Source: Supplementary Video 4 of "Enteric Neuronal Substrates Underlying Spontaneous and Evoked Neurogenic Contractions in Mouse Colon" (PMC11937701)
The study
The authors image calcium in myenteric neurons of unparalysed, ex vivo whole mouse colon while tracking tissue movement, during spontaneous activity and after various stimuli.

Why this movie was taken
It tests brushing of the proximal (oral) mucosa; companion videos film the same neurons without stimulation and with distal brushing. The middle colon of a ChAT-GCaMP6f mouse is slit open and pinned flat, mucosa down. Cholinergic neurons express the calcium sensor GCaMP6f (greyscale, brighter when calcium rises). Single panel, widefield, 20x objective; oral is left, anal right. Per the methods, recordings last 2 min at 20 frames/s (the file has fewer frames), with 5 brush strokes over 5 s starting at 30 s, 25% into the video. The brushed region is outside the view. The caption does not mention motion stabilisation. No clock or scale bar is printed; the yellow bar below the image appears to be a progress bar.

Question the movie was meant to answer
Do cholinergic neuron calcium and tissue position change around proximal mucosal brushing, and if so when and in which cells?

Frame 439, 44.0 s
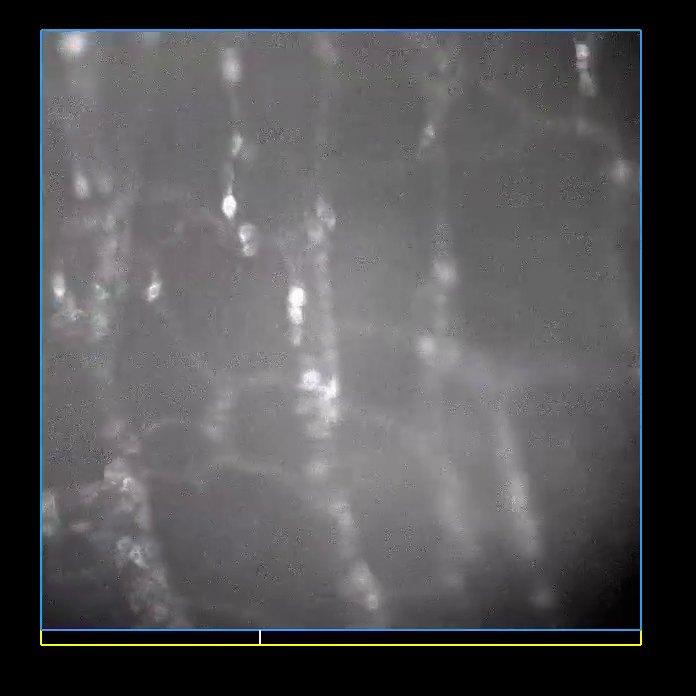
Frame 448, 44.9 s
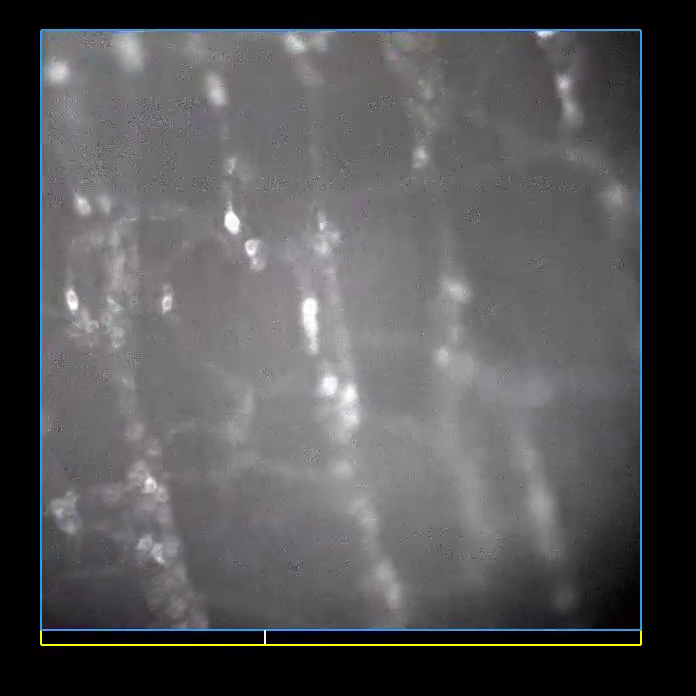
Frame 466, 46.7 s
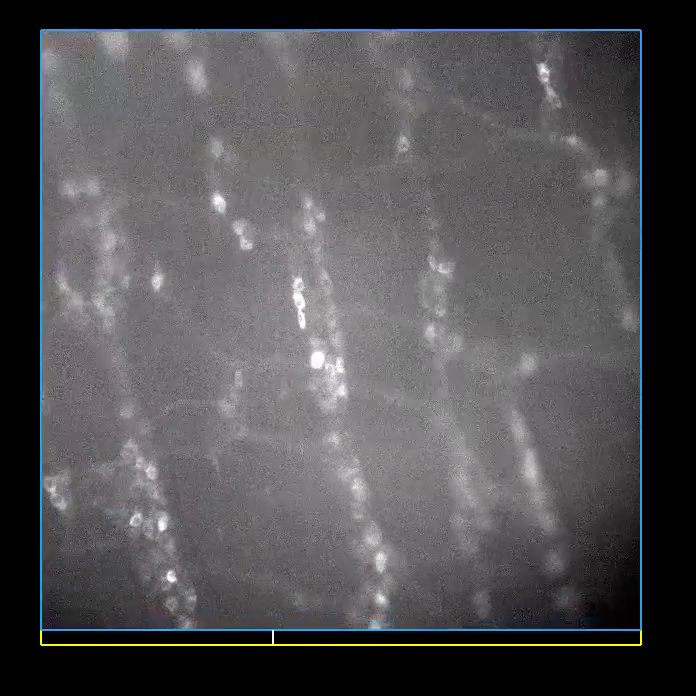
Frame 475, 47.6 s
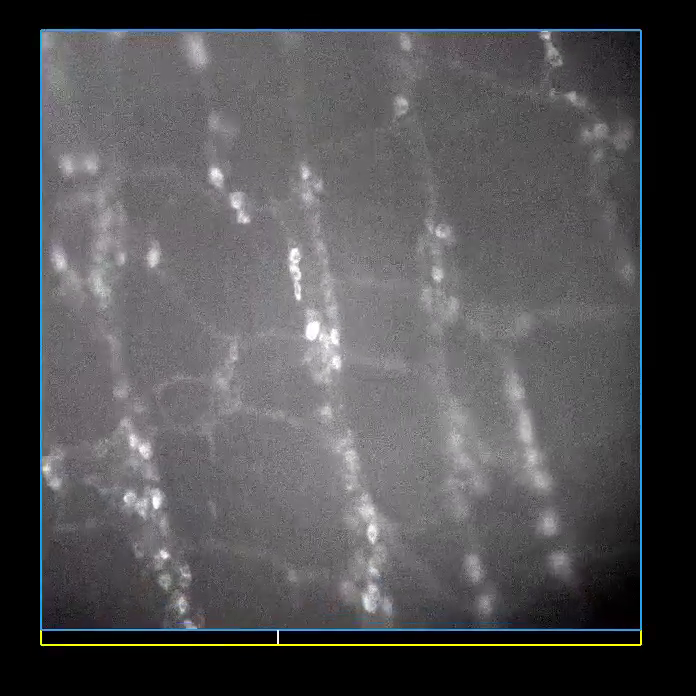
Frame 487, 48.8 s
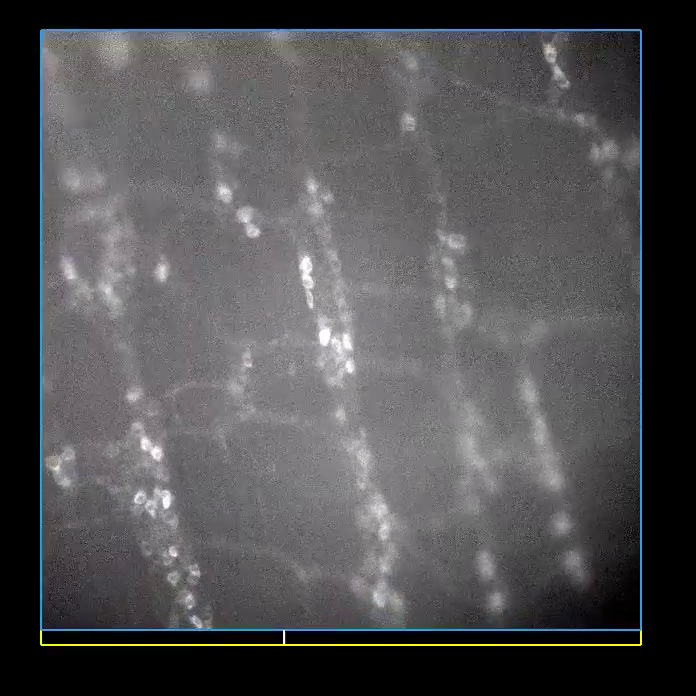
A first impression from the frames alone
A slow-wave-like rhythm may persist, slightly slowed, inside the neurogenic contraction. Seen: the notes time the downward (main contraction direction) phases of the wall as starting near 42.7, 48.0, 52.7, 57.3 and 61.3 s. Relaxation pulses then end near 65, 69.5 and 74 s. Those intervals are roughly 5.3, 4.7, 4.6, 4.0, 3.7, 4.5 and 4.5 s, close to the approximately 4 s ripple before brushing and at the end. Established: mouse colon has myogenic pacemaker activity at about 15 per minute (cited in the notes). Inference: the contraction may not replace the ripple. The pacemaker may gate it into steps, slower at first and returning to the resting period, so neurons would set gain while interstitial cells set step timing. The notes treated the steps as pauses or pull from outside and only invoked ripples during relaxation.

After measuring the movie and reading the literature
Gut ripple weakens locally at peak contraction
Steps of tissue movement about four seconds apart do occur inside one nerve-driven contraction of mouse colon, but the wall's own local squeezing rhythm seems weaker while it is most contracted, so a continuing pacemaker is not shown to time the steps.

What cannot be shown comes first. Whether a pacemaker keeps time through the contraction needs muscle or ICC calcium, or nerve block, across many contractions. None is available here, and the phase test on these movies is inconclusive.

The resting colon ripples about every 4 s. The first reader proposed that this rhythm continues inside the nerve-driven contraction and divides it into steps. The steps are real: tracked ganglia start moving downwards at 41.2, 48.0, 52.3, 56.9, 60.9, 64.9, 70.8 and 74.8 s. Five of the eight listed times are right within half a second. Most intervals are 4.0-4.6 s, hardly slower than rest; two are longer (6.8 and 5.8 s).

Position misleads because neighbouring wall can pull a patch. I therefore measured local circumferential strain. At 50-57 s strain ripple is about a third of its resting size while translation ripple is not reduced. The same test gave about half in the spontaneous and distal-brush movies: 3 of 3 contractions, but the same neurons in one preparation. The evidence has limits. The window is only about 1.6 cycles; a band-pass over 48-58 s showed hardly any fall (0.0043 against 0.0050), probably because the steep trend leaks in; and the distal-brush case is marginal.

In relaxation, strain pulses return at 62.7, 66.5, 71.0 and 75.6 s, over three times resting size, when cholinergic fluorescence is near baseline. With one consistent filter this rebound occurs in 2 of 3 movies, not in the spontaneous one; nor does movement rebound in mmc8.

Regular steps through the plateau occur in 1 of 3 movies. Phase after the contraction is near the extrapolated rhythm in the main movie and half a cycle off in the distal-brush movie. Muscle calcium in mmc1 shows pulses 5-7 s apart within its contraction, two of four visible only in one strip, then a 4.0-4.6 s rhythm. This leaves a slowed, continuing pacemaker possible.

My reading, at about even odds, is that the familiar phasic rhythm is weakened or masked at the plateau and returns in relaxation, with plateau steps largely imported. The ICC origin and outside pull are inferences; neurons setting gain and ICC setting step timing is not shown.

The paper names the resting rhythm myogenic, notes its return, and plots stepped traces for this experiment in Figure 5C without discussing them in the passages read. Rat work from 2013 reported ripples superimposed on neurogenic contractions and enlarged afterwards. What remains new is small: strain separates local rhythm from carried movement in one preparation.

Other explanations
(1) Pacemaker continues and times the steps (first reader), about 25%. For: 4.0-4.6 s intervals at 48-65 s in the main movie; main strain-minimum phases 0.97, 0.11, 0.16 on the way in and 0.80-0.93 after, fairly near extrapolation; mmc1 left-strip muscle calcium peaks at 15.2, 20.6, 27.3, 34.1 s within the contraction (only the first two seen in the whole field). Against: regular plateau steps in 1 of 3 movies (mmc3 peak intervals 7.7, 4.3, 10.7, 7.3 s; mmc5 2.4, 1.6, 2.6 s); post-contraction phase half a cycle off in mmc5 (0.49-0.63), so 1 of 2 usable tests each way; reduced local strain ripple. The y-strain correlation flips from +0.6 at rest to -0.7 in relaxation, so downward phases are not equivalent.
(2) Passive recoil or ringing of the pinned sheet, about 12%: fits decaying pulses after 60 s; not tested.
(3) Steps locked to cholinergic volleys, about 10%: contrast peaks at 48.0 and 51.5 s coincide roughly with two steps, with focus and motion confounds; later pulses occur near baseline contrast, though some ganglia decay slowly. Non-cholinergic neurons are not seen.
(4) Tracking or detrending artefact, about 3% for the steps; it matters more for the exact size of plateau damping.

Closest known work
Nearest opened: PMC3618275 (rat whole colon). Same: TTX-resistant ripples at slow-wave frequency 'could be seen superimposed' on neurogenic long-distance contractions in proximal colon, and were larger for 30-60 s afterwards (0.08 against 0.03 cm). Differs: rat, fluid-filled tube, diameter maps, no neuron imaging. Left as new: only the separation of local strain ripple from translation during the plateau, in one mouse preparation. Others opened: PMC7806270 (mouse submucosal ICC, about 15 cpm, pacing muscle; no motor complex in passages found); PMC4508510 (human strips, low-frequency contractions superimposed on slow-wave-rate ones); PMC3796268 (mouse CMMC is neural with 2 Hz oscillations, distinct from slow waves). PMC5401895 (rabbit ripples) seen in search only. Search covered open papers only.

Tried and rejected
Displacement Hilbert phase as a continuity test: offset -3.5 cycles, rejected because it slips through the 35-48 s transients and the y-strain sign flips. Strain-minimum phase: near preserved in main, half a cycle off in mmc5; inconclusive. Affine fit with changing track sets gave jumps, replaced by complete tracks. A check relaxation-to-rest ratios (including mmc3 0.0084 against 0.0053) dropped: relaxation windows were detrended differently from rest; the single band-pass of a check is used and removes the mmc3 rebound. Ripple arrest at 30.5-33.8 s not relied on: window under one cycle. mmc2 ripple too small to test.

